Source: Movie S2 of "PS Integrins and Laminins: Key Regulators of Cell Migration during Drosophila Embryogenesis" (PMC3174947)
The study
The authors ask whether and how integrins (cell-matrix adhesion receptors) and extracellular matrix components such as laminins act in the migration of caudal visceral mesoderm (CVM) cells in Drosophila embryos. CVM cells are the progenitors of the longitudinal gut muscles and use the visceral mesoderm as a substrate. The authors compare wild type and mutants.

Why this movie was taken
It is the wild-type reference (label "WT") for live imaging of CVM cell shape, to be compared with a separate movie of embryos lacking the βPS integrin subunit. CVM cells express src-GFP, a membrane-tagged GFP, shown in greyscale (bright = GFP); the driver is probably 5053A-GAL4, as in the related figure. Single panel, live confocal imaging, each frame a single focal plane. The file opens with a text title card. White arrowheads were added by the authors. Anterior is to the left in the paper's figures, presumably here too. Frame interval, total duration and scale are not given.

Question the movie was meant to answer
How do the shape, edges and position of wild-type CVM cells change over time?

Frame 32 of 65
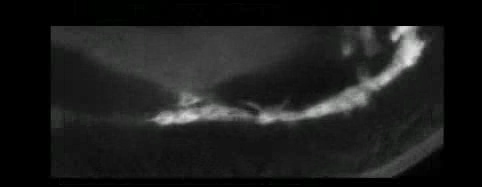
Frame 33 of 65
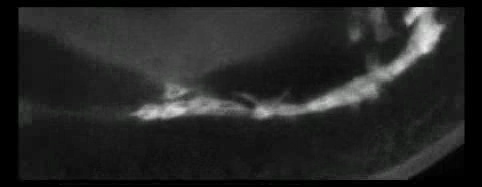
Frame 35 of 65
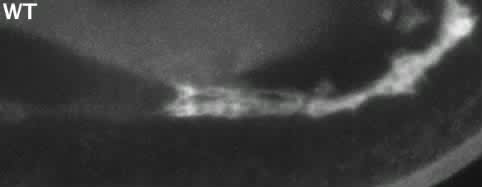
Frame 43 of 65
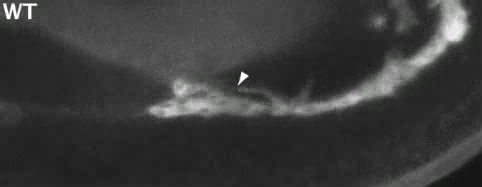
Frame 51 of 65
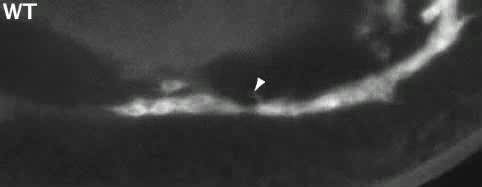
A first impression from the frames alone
The arched 'filopodium' seems to arise when a pre-existing strand loses its front contact, then withdraws. Seen: in frames 35-41 the upper of two parallel src-GFP strands runs continuously from the leading cells to the front of the followers, above a dark slit. By frame 43 the same line is an arch with an apparently free forward tip, and it shortens to a stub by frame 52 and is gone by frame 54. No outgrowth of this process from a bare membrane is seen. Inference: it may be a released intercellular tether or retraction fibre, left as leaders move away, rather than an exploratory filopodium. This matters because filopodia counts compared between wild type and integrin mutants would mix two structures with different causes: exploration, and failed or released adhesion. A filopodium lying along the leaders from the start and uncovered as they moved remains possible.

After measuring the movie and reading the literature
Thin cell process withdraws; its origin is unclear
In one fly embryo, a thin finger of membrane on a migrating muscle-precursor cell was already lying against neighbouring cells when the recording began, became visibly free as a gap opened, and shrank away over about eight minutes, so the movie cannot say whether it grew out as a probe or was left from a broken contact.

The test this finding most needs came out negative: the movie does not show the strand losing a front contact. Before frame 43 its front end merges with leading-cell membrane and yolk haze, and its measured position swings by tens of pixels with the detection setting. Whose membrane it is, and how it was born, cannot be tested here.

Caudal visceral mesoderm cells stream forward along the gut. The authors arrow a thin process between leading and following cells, under a title saying the cells send filopodia. The first reader suggested it was instead a strand released from the cells ahead.

The visible sequence is largely real, in 1 of 3 processes of one movie. A thin line over a dark slit is present from the first live image. By frames 43-44 it has a free tip; by frame 54 it is gone. The published still shows the same hooked, free-ended process. Its brightness hardly changes as it shortens, so focus loss is an unlikely main cause. But frames 35-38 are one repeated image, leaving only four early time points.

Two corrections follow. First, shortening is mostly the cell catching up: the tip withdraws 6-10 px in frames 43-50, while the base moves about 14 and the notch in front of it 18. Second, the base was not plainly at the followers' front. At frames 40-41 the deeper notch is behind it in all four bands measured; from frame 43 it is in front in nearly all. A cell may have passed from leaders to followers, but frames 35, 39 and 42 are mixed, so this is moderate support for an inference.

I earlier took a forward advance of the strand's front as evidence against a tether. That failed a robustness check and is withdrawn. What remains is gradual withdrawal without visible recoil, which at about 53 s per frame does not exclude a tether. I lean to a forward process uncovered and retracted (about 40%) over a released contact (about 30%), with a reshaped cell outline also possible (about 20%).

The paper shows the structure as a projection. I found no protrusion counts, only migration-delay plots, so the suggested bias in wild-type versus mutant counts has nothing to act on. The other movies cannot resolve the event. The nearest paper already describes transient neighbour contacts in this stream. This is one undecided example of a familiar kind.

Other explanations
1. Released intercellular tether or retraction fibre (first reader; about 30%). FOR: the line runs into leader signal at first and becomes free as the front notch opens. AGAINST: no rapid recoil, but sampling is about 53 s so fast recoil could be missed or a slack tether could withdraw slowly; bowing up to 7 px (frame 41) argues against tension, but traces at frames 39-41 are noisy and frame 40 failed.
2. Cell outline reshaping (about 20%): with membrane-tagged GFP the upper line and slit may first be the upper edge and dark interior of one cell. FOR: U-shaped closed end at x about 300 at frames 35-39. AGAINST: clearly free, thin, hooked process later.
3. Focal-plane exit as main cause of shortening (about 10%). FOR: single focal plane; the upper lobe fades by frame 61. AGAINST: ridge intensity stays 74-82 while length falls 35 to 10 px; partial exit is not excluded.
Compression noise by the arrowheads disturbs the tip but the ridge exists before any arrowhead.

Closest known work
Nearest: PMC11165717 (opened, passages): CVM cells have transient, dynamic interactions with neighbours in the first half of migration, then more stable contacts after division (posterior turn, stage 12). Same: contact turnover in these cells. Left as new: only one process followed from apparent contact to withdrawal, mechanism open.
PMC10508689 (opened, passages): dynamic filopodia contacting neighbours in the same lineage, later stages; detachment origin not raised in passages read.
PMC13237313 (opened, passages): thin connections form by protrusion or by dislodgement, both reported in zebrafish gastrula; same distinction, other structure and organism.
PMC3102083 (opened, passages): intercellular bridges in zebrafish, occasional fragmentation.
PMC7862658 (opened, passages): fly testis myotubes with filopodia at contacts and free edges; long interconnecting processes when stretched.
PMC3265058 (CVM and FGF): tried, not available.

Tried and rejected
- Forward advance of the visible front end before frame 43 (22 px against 9 px for the leader tip): rejected, because the position depends on threshold and gap tolerance.
- Strong form of the notch switch, 'behind at all early frames': narrowed to frames 40-41; bands disagree at 35, 39 and 42.
- Neighbouring unarrowed spike as a positive control for outgrowth: its top stayed at y 77-80 while the band beneath dropped from 88-90 to 98, so it is not a clean outgrowth. The lower process (arrowed at frames 60-65) deepens from a corner by several px over frames 52-62, nearer to outgrowth.
- Leader-tip detection at threshold 70 failed on several frames; 85 and 100 agree within 4 px.
- Frame 34 and intro stills look like a moment near frame 46 and were not used as early time points.
- Movies S1 and S3 give no resolvable case; this is no evidence of absence.
- Seven searches found no report of this event.

